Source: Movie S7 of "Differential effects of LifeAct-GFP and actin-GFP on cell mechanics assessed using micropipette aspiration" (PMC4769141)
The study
The authors label actin in living cells with either LifeAct-GFP or actin-GFP, pull single cells partly into a glass micropipette by suction, and compare how each label relates to cell mechanics, membrane blebbing and the visibility of actin.

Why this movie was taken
It is the actin-GFP example. It shows one human bone marrow mesenchymal stem cell, transfected with an actin-GFP plasmid, detached with trypsin and suspended in medium. Green is actin-GFP, which labels both filamentous and monomeric actin. This is the confocal fluorescence channel only, in a single panel; the brightfield view of the same cell is a separate movie, and the pipette itself is not labelled. In the methods, the pipette inner diameter is 7-8 µm, a 50 Pa tare pressure holds the cell, then 0.76 kPa suction is applied at 0.38 kPa/s, with images every 2 s over 3 min at room temperature. No clock is visible in the frames supplied, so the exact movie timing is unsure. The caption gives a 10 µm scale bar, but none is visible in those frames.

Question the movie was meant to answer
How do the cell's shape and its actin-GFP signal change, if at all, during aspiration, and where?

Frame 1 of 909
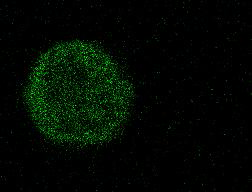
This mesenchymal stem cell has lost its adhesions to trypsin, so it no longer carries the stress fibres typical of a spread cell. In suspended cells generally, a thin actomyosin cortex beneath the membrane sets surface tension and, with the cytoplasm and stiff nucleus, resists deformation. Linker proteins such as ezrin tie membrane to cortex. Suction into a pipette narrower than the cell will test both: the cortex may stretch and flow inward with the membrane, or the membrane may tear away and balloon out as a bleb, into which actin can later reassemble.

For now the cell is nearly spherical, with no long projection drawn from it. One flank bulges slightly where the tare pressure seats it; the separate brightfield view of this cell shows a shallow cap already inside the pipette mouth. Actin-GFP fills the cell as a weak, grainy haze, stronger in a broad peripheral band and dimmer in a large central area. That area could be the nucleus, organelle-packed cytoplasm or both, since brightfield shows a body crowded with granules and no clear nuclear outline. The band is too wide and diffuse to be cortex alone, so it probably mixes cortical filaments with cytoplasmic monomer. Because the reporter marks both pools, and photon noise is high here, a sharp cortex cannot be resolved, and its absence from view does not mean it is missing.

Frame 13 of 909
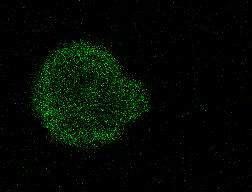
The suction has begun to draw the cell in. A short, rounded projection now stands out from the flank that bulged earlier, with a distinct shoulder on either side, which confirms that bulge as the pipette mouth. The projection is a little under half the cell's diameter across and roughly as long as its own radius, while the rest of the cell stays round and has shifted slightly toward the mouth. If the movie spans the 3 min recording, this took only a few seconds, about the pressure ramp. So fast a response is probably mostly elastic stretching of cortex and cytoplasm, with slower viscous creep possible later.

Actin-GFP fills the projection about as strongly as the body's outer layer, and the dim central region remains in the body. The brightfield view of this cell shows granular cytoplasm reaching right up to the projection's flat tip, so cortex, organelles and membrane are apparently still entering together. Actin-GFP alone could not show this, because monomer would quickly fill a bleb too.

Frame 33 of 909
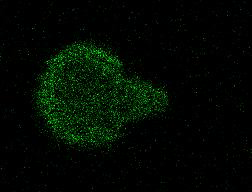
The membrane tears away from the cell's cortex and a bleb starts at the leading end of the tongue. The tongue nearly doubles in length within about 4 s, and its second step, roughly 2 µm in 2 s, is larger than its first although the pressure ramp should be ending. The brightfield view of the same cell shows what this burst is: granular cytoplasm, which had filled the tongue, stays near the mouth while a smooth, granule-free dome bulges ahead of it. A membrane freed from its linkers would do this, as cytosol squeezes through the cortex and inflates it. Suction here far exceeds the roughly 0.15 kPa reported to detach the membrane in stem cells of this type (PMC4255193).

The tongue accordingly tapers to a narrower, rounded tip, which is probably the young bleb before it fills the bore. Actin-GFP already reaches that tip, as expected for diffusible monomer, though somewhat more weakly than in the layer behind it. That layer probably includes the cortex left behind. The rear of the body edges toward the mouth, so the body is still feeding the pipette.

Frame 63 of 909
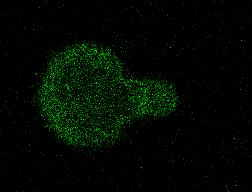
The bleb is still expanding, but its burst has given way to steadier growth. The tongue lengthens by about a fifth over some 6 s, in three similar steps of about half a micrometre, each far smaller than the jump before. Cytosol is probably still flowing through or around the retained cortex into the detached membrane, with viscous creep of the cortex itself contributing less.

The bleb has widened against the pipette wall, so the narrow tip becomes a near-cylinder with a blunt end. In brightfield its interior is smooth and clear, while granular cytoplasm stops well behind its tip. This explains why actin-GFP is stronger in the tongue than in the adjoining dim interior: bulky organelles are held back, and the organelle-free cytosol ahead of them carries more reporter per volume. The dim region at the tongue's base is therefore probably organelle-packed cytoplasm, with or without the nucleus. A stronger actin-GFP band crosses the tongue at its front, where retained cortex would lie. The young bleb ahead is roughly a fifth dimmer than this band, so the cortex appears to have stayed behind.

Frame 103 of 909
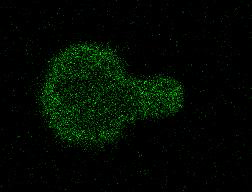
The bleb now grows slowly rather than in a burst. The tongue lengthens by only a little over a tenth in about 8 s, while the rear of the body barely edges toward the mouth. The boundary between the dim, organelle-rich base and the actin-GFP band ahead of it hardly moves over the same time, so almost all of this gain is detached membrane advancing, not cortex. In brightfield, likewise, the clear compartment lengthens and the granules stay near the mouth. Small, discrete advances reflect the roughly 2 s imaging interval rather than jerky yielding by the cell.

The bleb nearly fills the bore, so it looks like a plain cylinder with a blunt tip rather than a separate sphere. Actin-GFP within it has strengthened to about the level of the body's peripheral band. Monomer entering with the cytosol could do this, and so could a new cortex assembling under the bleb membrane, as reported with LifeAct in aspirated stem cells (PMC4255193). This reporter cannot separate the two, and no bright rim marks the tip.

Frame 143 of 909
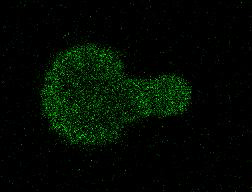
The bleb keeps expanding under suction, and its growth is not slowing for now. The tongue lengthens by about a seventh, slightly more than over the previous interval of equal duration, and its tip advances in small, similar steps. The organelle-rich front at its base moves forward only about a quarter as far or less, so membrane is still being pulled out ahead of the retained cortex. Steady growth suggests that cytosol is still supplied through or past the cortex and that spare membrane is still available.

The rear of the body stays almost still. This does not mean cytosol is no longer being supplied: the bleb's added volume is so small that the much larger body need shrink only imperceptibly.

Actin-GFP reaches the blunt tip at about the strength of the peripheral band. The bleb no longer looks dim beside the stronger band behind it, which probably means that reporter has filled it. No bright rim shows a new cortex. The dim region extends into the tongue's base, where brightfield shows granules; it need not be nucleus.

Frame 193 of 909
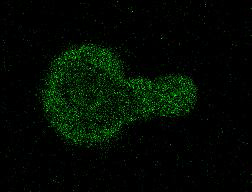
The bleb keeps growing, but more slowly again. The tongue lengthens by only about a twelfth over a somewhat longer interval (about 10 s if the movie spans 3 min), in small advances, with no backward slip. The pause in slowing over the previous interval was therefore brief. Membrane tension, friction at the pipette wall or actin reassembling beneath the bleb membrane could each be starting to resist expansion.

The tip is rounded, and a shallow notch on one side sets it off from the base of the tongue. There the tongue is about a tenth narrower than the bleb ahead. Its position is that of a bleb neck: in brightfield, granular cytoplasm fills the tongue behind it and a smooth, clear compartment fills the tongue in front. The retained cortex may be holding the membrane in at this edge. Actin-GFP is somewhat weaker at the notch than on either side, and fills the bleb to its tip.

In the body, the peripheral band keeps about the same strength, so its clearer look in single images does not show actin moving to the cortex.

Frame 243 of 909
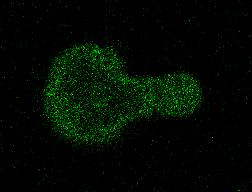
The bleb is still lengthening, and its growth is slowing gradually. The tongue gains about a fifteenth of its length over an interval as long as the last, in small forward steps, while the rear of the body barely moves. The tip is detached membrane, so its slowing reports growing resistance in the bleb or a failing supply of cytosol and membrane, not just viscous flow of the cortex.

The bleb neck holds. Averaged over neighbouring images, the tongue stays about a tenth narrower just ahead of its granular base, and the indentation's apparent switch from one side to the other is no more than noise. A faint dim line crosses the tongue here, between a stronger actin-GFP band behind and the evenly filled bleb in front. The band is probably the retained cortex with actin-rich cytoplasm packed against it; in LifeAct-labelled cells from the same study, such a cortex stays behind as a distinct arc.

The dim region narrows into the tongue's base between brighter flanks. Brightfield shows granules filling this base, so it is organelle-packed cytoplasm at least, and no deforming nucleus is shown.

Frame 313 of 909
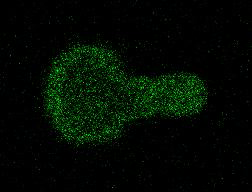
The bleb keeps growing at a low rate, close to that of the last interval or slightly slower. The tongue lengthens by about a fifteenth (over about 14 s if the movie spans 3 min), in small forward steps, while the rear of the body stays put. The sudden advance that freed the membrane is long past; what remains is slow inflation of an existing bleb against rising resistance.

The waist persists partway along the tongue, on both sides, and creeps only slightly forward while the tip advances. It still lies between the granular cytoplasm and the clear bleb seen in brightfield, which supports a bleb neck over a fixed feature of the pipette. Actin-GFP is similarly strong in the bleb and in the band behind the neck. That does not argue against a bleb, because this reporter includes monomer, which can pass the cortex and fill it.

The dim, organelle-rich region keeps its front near the same place in the tongue's base when neighbouring images are averaged. Its weaker outline in single images is therefore noise rather than withdrawal.

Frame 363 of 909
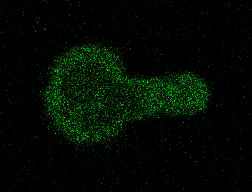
The bleb is still lengthening, but only just: the tongue gains about a thirtieth (over about 10 s if the movie spans 3 min), somewhat over half the previous rate, and the rear stays put. Under steady suction, this slowing means that something now resists the bleb more. Tension in its membrane, wall friction and a new cortex under the membrane are all candidates, and nothing here separates them.

The dim region again reaches into the tongue's base, flanked by stronger actin-GFP that runs from the body's shoulders along its sides and closes across the tongue in front of it. Such an envelope of stronger signal is what a retained cortex around organelle-packed cytoplasm would look like. In brightfield the same space is filled with granules, so a nucleus funnelling into the mouth is not needed to explain it.

The waist looks softer in single images but keeps its width and position on averaging, so the bleb neck remains. Actin-GFP fills the bleb evenly to its tip, without a bright cap.

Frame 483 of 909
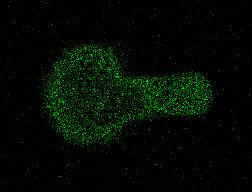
The bleb has nearly stopped growing. The tongue lengthens by only about a thirtieth, as in the last interval but over more than twice the time (about 24 s if the movie spans 3 min), in barely resolvable forward steps with no retraction, and the rear stays put. The cell is therefore approaching balance with the suction. Near the tip, the bleb's own membrane, and any cortex rebuilt beneath it, must carry the load; behind the neck, the retained cortex probably helps.

The organelle-rich front in the tongue's base keeps moving too, by only about a fifth of a micrometre. It still ends behind a stronger band of actin-GFP, with the evenly filled bleb ahead. The retained cortex is thus probably creeping slowly into the pipette, with granules packed behind it. Brightfield gives no outline of a nucleus wedged here.

The tip stays blunt and filled with actin-GFP. No bright cap appears, so a dense new cortex at the bleb tip is not seen, though monomer and noise could hide a thin one. No sudden jump suggests a further detachment.

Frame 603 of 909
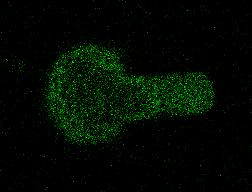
The cell is now close to mechanical balance with the suction. The bleb's tip gains about two percent of the tongue's length (over about 24 s if the movie spans 3 min), mostly early in the interval, then moves by little more than the flicker of its edge. The rear may shift slightly the same way, so part of this small gain could be movement of the whole cell. There is no retraction to suggest that actomyosin is pulling the bleb back.

The organelle-rich region in the tongue's base, by contrast, creeps forward by a few tenths of a micrometre behind its band of stronger actin-GFP. With the tip almost still, the retained cortex is probably inching into the bleb. Single images blur this edge, but averages of neighbouring ones show it.

A small brighter patch recurs in the dim interior of the body at a fixed place relative to the cell. It could be an actin-rich structure or reporter-rich cytoplasm between organelles; its identity is unknown. Actin-GFP fills the blunt bleb evenly, without a bright cap.

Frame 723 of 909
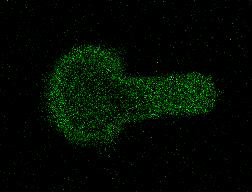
The cell holds its deformed shape with the suction still on, and the bleb's growth is almost too small to separate from noise. The tip gains one or two percent of the tongue's length over about 24 s (if the movie spans 3 min), and the rear wavers by as much without a trend. A purely viscous cell would keep flowing in under a constant pull, so this near-plateau means that elastic or restoring tension now balances most of the load. Bleb membrane, a rebuilt cortex and the retained cortex at the neck could all share it.

The organelle-rich region still ends behind its stronger actin-GFP band, with no clear advance. The small patch inside the body's dim region stays at the same place in nearly every image, so it is a real structure and not noise, though what it is remains unknown.

Actin-GFP remains even to the blunt tip. Right at the end, sparse signal appears just beyond the centre of the tip, where brightfield shows a tiny bump on the bleb. The membrane may be starting to bulge a second time there.

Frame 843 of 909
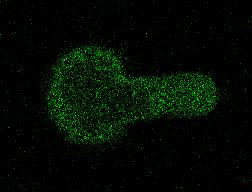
A small secondary bleb now stands out from the tip of the first. Faint actin-GFP builds up just beyond the tip, from near background to about a sixth of the strength inside the main bleb, and stays confined to its centre. The brightfield view shows a rounded nub growing at the same place, about 2 µm across. The membrane, perhaps already supported by some rebuilt cortex, has probably given way locally; a vesicle budding from the bleb would look similar. Its weak signal may mean that little reporter has entered, or that so small a nub lies partly outside the optical section.

The main bleb itself is in near-balance with the suction. Its tip gains one or two percent of the tongue's length, and the rear shows no sustained shift (over about 24 s if the movie spans 3 min).

The organelle-rich region still ends about a third of the way along the tongue behind a band of stronger actin-GFP. The neck just ahead of it persists, though single images make it seem to come and go. Retained cortex at this edge explains both better than a nucleus lodged in the mouth.

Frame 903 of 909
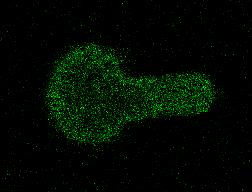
The cell holds its drawn-in, blebbed shape almost to the end of the recording, then recoils slightly. Until the last image the tongue neither lengthens nor shortens measurably, and the small secondary bleb keeps its faint actin-GFP signal. In the last image the main bleb's tip sits back by about three percent of the tongue's length, close to half a micrometre. The final brightfield image shows the same backward step while the pipette mouth stays fixed, with the bleb tip moving most, the granular cytoplasm at the tongue's base less, and the body least. So graded a movement is recoil of the cell, not a shift of the pipette. It is probably passive and elastic, perhaps because suction was being released, although the pressure then is not shown.

Stronger actin-GFP still lines the shoulders and the tongue's sides and crosses it in front of the dim, organelle-rich region. The main bleb ahead stays evenly filled, with no bright cap. Across the movie, rapid entry and membrane detachment gave way to slow bleb growth and then a near-plateau.

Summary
A detached stem cell resists suction through its actomyosin cortex, cytoplasm and nucleus, and through the linkers tying membrane to cortex. Here those linkers fail. The cell began nearly spherical (frame 1) and put a short tongue into the pipette by frame 13, about 3 s in (the 2 s imaging interval makes 909 frames about 3 min). Between frames 13 and 33 the tongue nearly doubled. The separate brightfield view of the same cell shows a smooth, granule-free bleb leaving the granular cytoplasm behind. Stem cells of this type bleb readily: detachment needed about 0.15 kPa, and 99% blebbed when aspirated at a similar suction to this one (PMC4255193). The tongue was about 1.4 times its own width long at 20 s (frame 103) and 1.8 times at 48 s (frame 243). Growth had nearly stopped by about 95 s (frame 483), near twice its width. From about frame 723 a small secondary bleb, about 2 µm across, formed at the tip. The cell recoiled by about half a micrometre in the last image. The body stayed rounded and narrowed slightly.

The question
The shape change is answered clearly. The cell enters at the pipette mouth, blebs there by frame 33, and extends more slowly until about frame 483 (compare frames 1, 33, 103, 243, 603 and 903). Most of the later lengthening is bleb: after frame 33 the tip advances about 9 µm, whereas the front of the organelle-rich cytoplasm advances only about 1.5-2.5 µm. The actin-GFP change is answered partly. The young bleb is roughly a fifth dimmer than the band of stronger actin-GFP behind it (frames 33-63), then matches the body's peripheral band from about frames 103-143 onward. That band, the dip in signal ahead of it and the neck persist to the end, which fits a retained cortex. No bright tip cap appears, and the secondary bleb stays faint. Brightfield shows the bleb, but actin-GFP alone could easily be read as unbroken flow, because monomer fills it. Whether a new cortex forms under the bleb membrane is not answered.

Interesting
The cortex may sieve the cytoplasm. Granules stay behind the neck while actin-GFP passes, so the leftover cortex probably holds organelles back and lets cytosol through. The dim interior at the tongue's base is then organelle-packed cytoplasm rather than a lodged nucleus. Confidence is high for the two compartments and moderate for the cause. LifeAct with organelle and DNA dyes would test this.

The cell may unfold spare membrane. From the outlines, and assuming rotational symmetry, apparent surface area rises by about 12-15% while volume changes by only a few percent, whereas lipid bilayers generally rupture after stretching only a few percent. Folds or exocytosis could supply the difference. Confidence is low to moderate, since one noisy section was measured. A membrane dye with 3D imaging would test this.

The bleb stalls and then gives way locally. Membrane tension, a rebuilt cortex or wall friction could stop it, and a weak spot could make the secondary bleb. The graded recoil at the end points to stored elastic tension, probably as suction was released. Confidence is high for the events and low for their causes. LifeAct imaging, latrunculin and a timed pressure release would help separate these.

